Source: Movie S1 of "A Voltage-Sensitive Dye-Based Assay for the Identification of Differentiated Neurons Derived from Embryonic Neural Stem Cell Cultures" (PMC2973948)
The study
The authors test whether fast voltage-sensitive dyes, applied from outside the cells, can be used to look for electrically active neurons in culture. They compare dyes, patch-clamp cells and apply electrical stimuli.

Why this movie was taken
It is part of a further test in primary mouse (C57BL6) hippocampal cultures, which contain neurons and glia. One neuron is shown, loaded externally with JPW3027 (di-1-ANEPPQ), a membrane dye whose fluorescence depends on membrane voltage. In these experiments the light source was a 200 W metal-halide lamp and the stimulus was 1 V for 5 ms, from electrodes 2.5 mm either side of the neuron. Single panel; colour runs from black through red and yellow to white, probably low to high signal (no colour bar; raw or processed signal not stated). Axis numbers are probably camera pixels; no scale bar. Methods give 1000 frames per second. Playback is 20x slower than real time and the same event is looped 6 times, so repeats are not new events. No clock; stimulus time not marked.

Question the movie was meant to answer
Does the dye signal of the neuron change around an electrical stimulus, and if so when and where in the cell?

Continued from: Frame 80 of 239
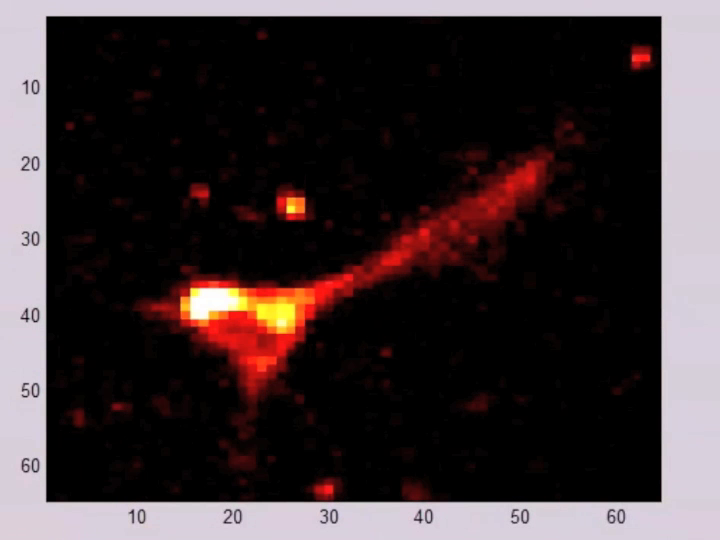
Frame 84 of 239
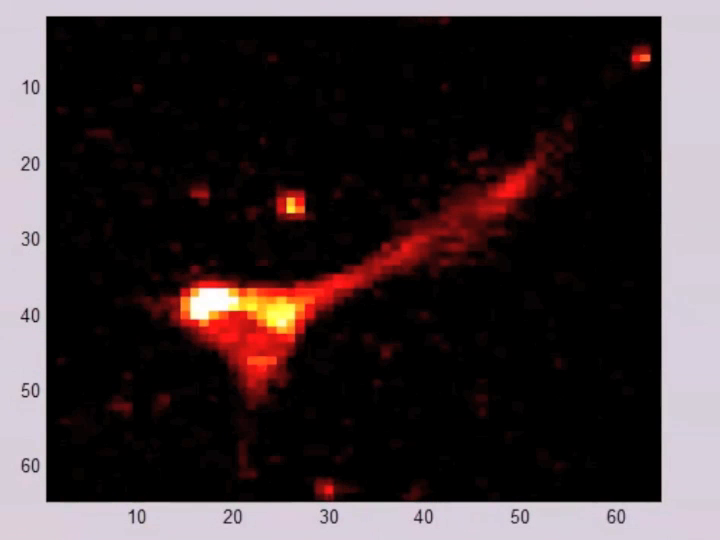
The neuron shows no detectable depolarization and is probably still near rest, just before the cell-wide rise is due to replay. The JPW3027 signal in the dimmer patch of the cell body stays within its flicker. The long process becomes smoother where it leaves the cell body, while the short side process fades and the downward process thins to a broken trace. The first two of these changes were also seen around frame 44, so they are probably replayed noise rather than opposite polarization of the two sides.

The cell body shows no gradual climb before the expected jump. Synaptic current often charges a neuron over several milliseconds before sodium channels open regeneratively, so a large, slow approach to threshold looks unlikely. A ramp of 10-15 mV, however, would change this dye by only about one percent and could be hidden, so what brings the cell to the rise remains unknown.

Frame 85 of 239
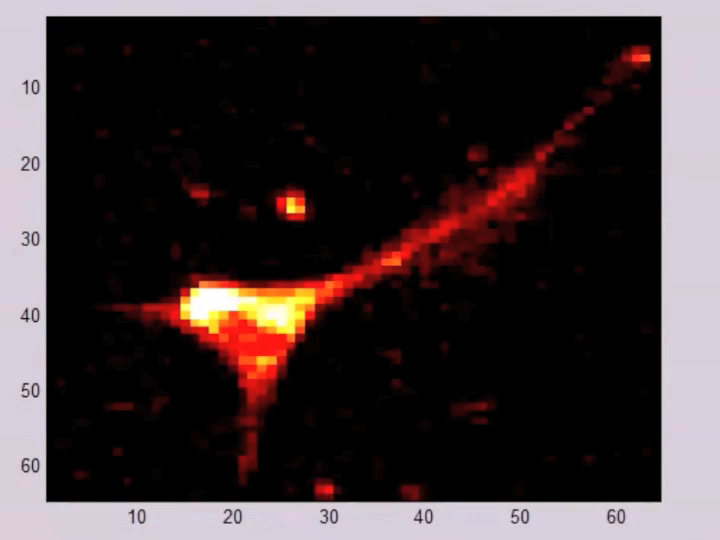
The neuron depolarizes abruptly again, 40 frames after the last rise, so this is almost certainly a third showing of the same event. Between two neighbouring frames, the JPW3027 signal climbs throughout the cell body: the dimmer patch gains a near-maximal core and the membrane below it brightens. The short side and downward processes become continuous, while the isolated spot above the cell hardly changes. With no climb seen beforehand, the jump fits sodium channels opening regeneratively, though the replay cannot show that they did.

A narrow core of the long process brightens by roughly a fifth and runs on as a thin end to the far spot, while the diffuse flanks hold their level. This suggests that the neuron's own neurite is a thin strand within the broader process. Current from the cell body, or a spike travelling along the neurite, could depolarize this distant membrane within a frame. The whole strand brightens in the same image, so no travelling front can be followed. The far spot itself does not brighten clearly, so it is probably not part of the responding membrane.

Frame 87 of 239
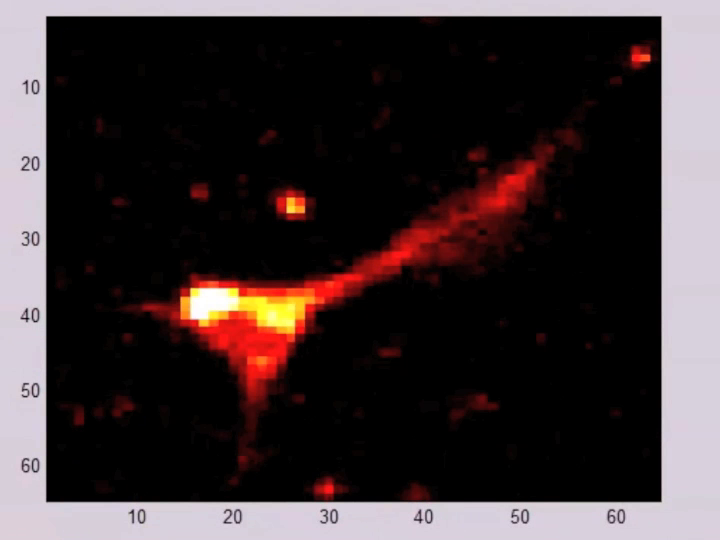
The neuron is probably repolarizing again, almost certainly in the third showing of the same fall. Over two frames the JPW3027 signal drops in the dimmer patch of the cell body, which loses its near-maximal core, and in the membrane below it. The short side and downward processes fade too, while the isolated spot above the cell barely changes. Inactivating sodium channels and potassium efflux would produce such a fall, but so would passive decay of a subthreshold response.

The thin link at the end of the long process vanishes as the cell body dims, so it is probably dyed neuronal membrane. The far spot keeps its bright core through both the rise and the fall, as separate dyed material would. The link's near-disappearance need not mean a huge voltage change, because a small dimming can push faint membrane below the display floor.

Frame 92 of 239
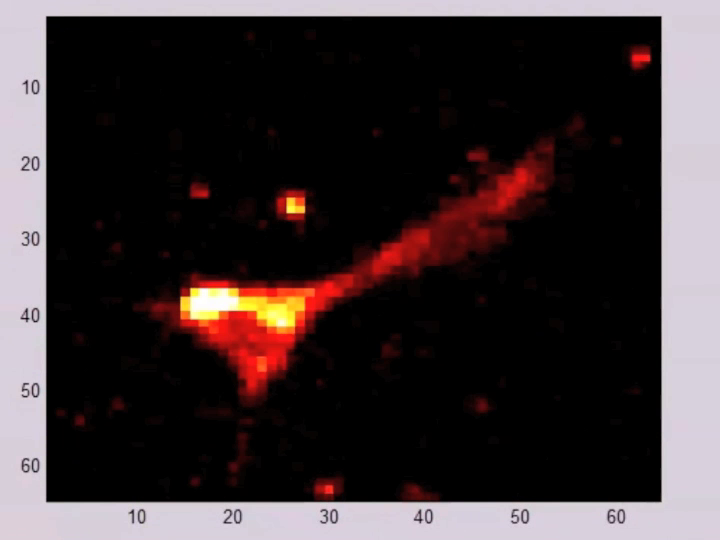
The neuron has probably completed the small tail of its repolarization and settled near rest, as it did at this stage of both earlier showings. The JPW3027 signal in the dimmer patch of the cell body slips slightly further and the downward process breaks into a faint trace. The cell body then levels off: one spot in the patch brightens at the end, but the downward and short side processes do not follow, so this is flicker rather than renewed depolarization.

In neurons generally, potassium channels opened by a spike close gradually, which brings the voltage smoothly back to rest, but passive decay could leave a similar tail.

The first two frames here are the same image, and only four different images make up this interval, so the tail lasts about two images. Movie frames cannot be counted as milliseconds, so its real duration is unknown.

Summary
A neuron rests with its interior negative. If it is depolarized to threshold, sodium channels open regeneratively; their inactivation and potassium efflux then restore rest. JPW3027 in the membrane follows such changes within each frame.

There is no clock, and many frames repeat, so times are in movie frames; each 40-frame pass holds only 24 different images. The signal was near baseline at frames 1–4, rose abruptly at frame 5 in the cell body and all three neurites, and had lost about two thirds of the cell-body rise by frame 7. The peak fills one image and the tail about two more; by frame 10 the neuron was probably near rest, where it stayed. An overlay bar, perhaps a stimulus marker, appeared below the cell at frames 32–33, and a thinner one at the edge of the field at frame 39. No rise followed before the pass ended.

The file holds six passes of this one recording, identical down to the noise. The rise recurs at 45, 85, 125, 165 and 205, with no other large, cell-wide event in any pass.

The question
Partly. The signal changes in one brief, reversible event. On the display it rises by about a quarter in the dimmer patch of the cell body and the membrane below it, and by roughly a fifth along a narrow core of the long process. The short side process, the downward process and the thin end of the long one emerge from near background. The brightest patch is saturated. Everything rises in the same image, so no starting point or spread is resolved. Off-cell spots and the diffuse flanks of the long process do not follow.

The timing relative to the stimulus is not answered. In each pass the rise comes before both bars, and the file ends on the second bar. The bars are unlabelled, differ in place and thickness, and may not mark pulses. Dyes of this family can brighten or dim on depolarization depending on the wavelengths used (PMC6646528), so reading the rise as depolarization is an assumption. The event fits an action potential, but the movie does not prove a spike or an evoked response.

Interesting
1. Only a narrow core of the long process brightens during the event; the diffuse flanks stay level. The flanks could be another cell's membrane that did not depolarize, with the neuron's own neurite a thin strand through it. Confidence is moderate for the pattern and low for the identity. A focus shift is a weak explanation, because the cell body also rises by a quarter and the isolated spots do not brighten. Neuronal and glial staining, plus repeats with tetrodotoxin, would separate these.

2. The thin end reaches the far spot during the rise, so this neurite extends further than it appears at rest. The spot's own core does not brighten detectably, so it is probably separate material. Filling the cell and staining MAP2 and ankyrin-G would trace the neurite and distinguish dendrite from axon.

3. The rise has no visible ramp, and no second event follows within the pass. It could be one spike, possibly spontaneous. Confidence is low, since small synaptic potentials would be hidden. Simultaneous patch recording, with and without glutamate-receptor blockers, would test this.

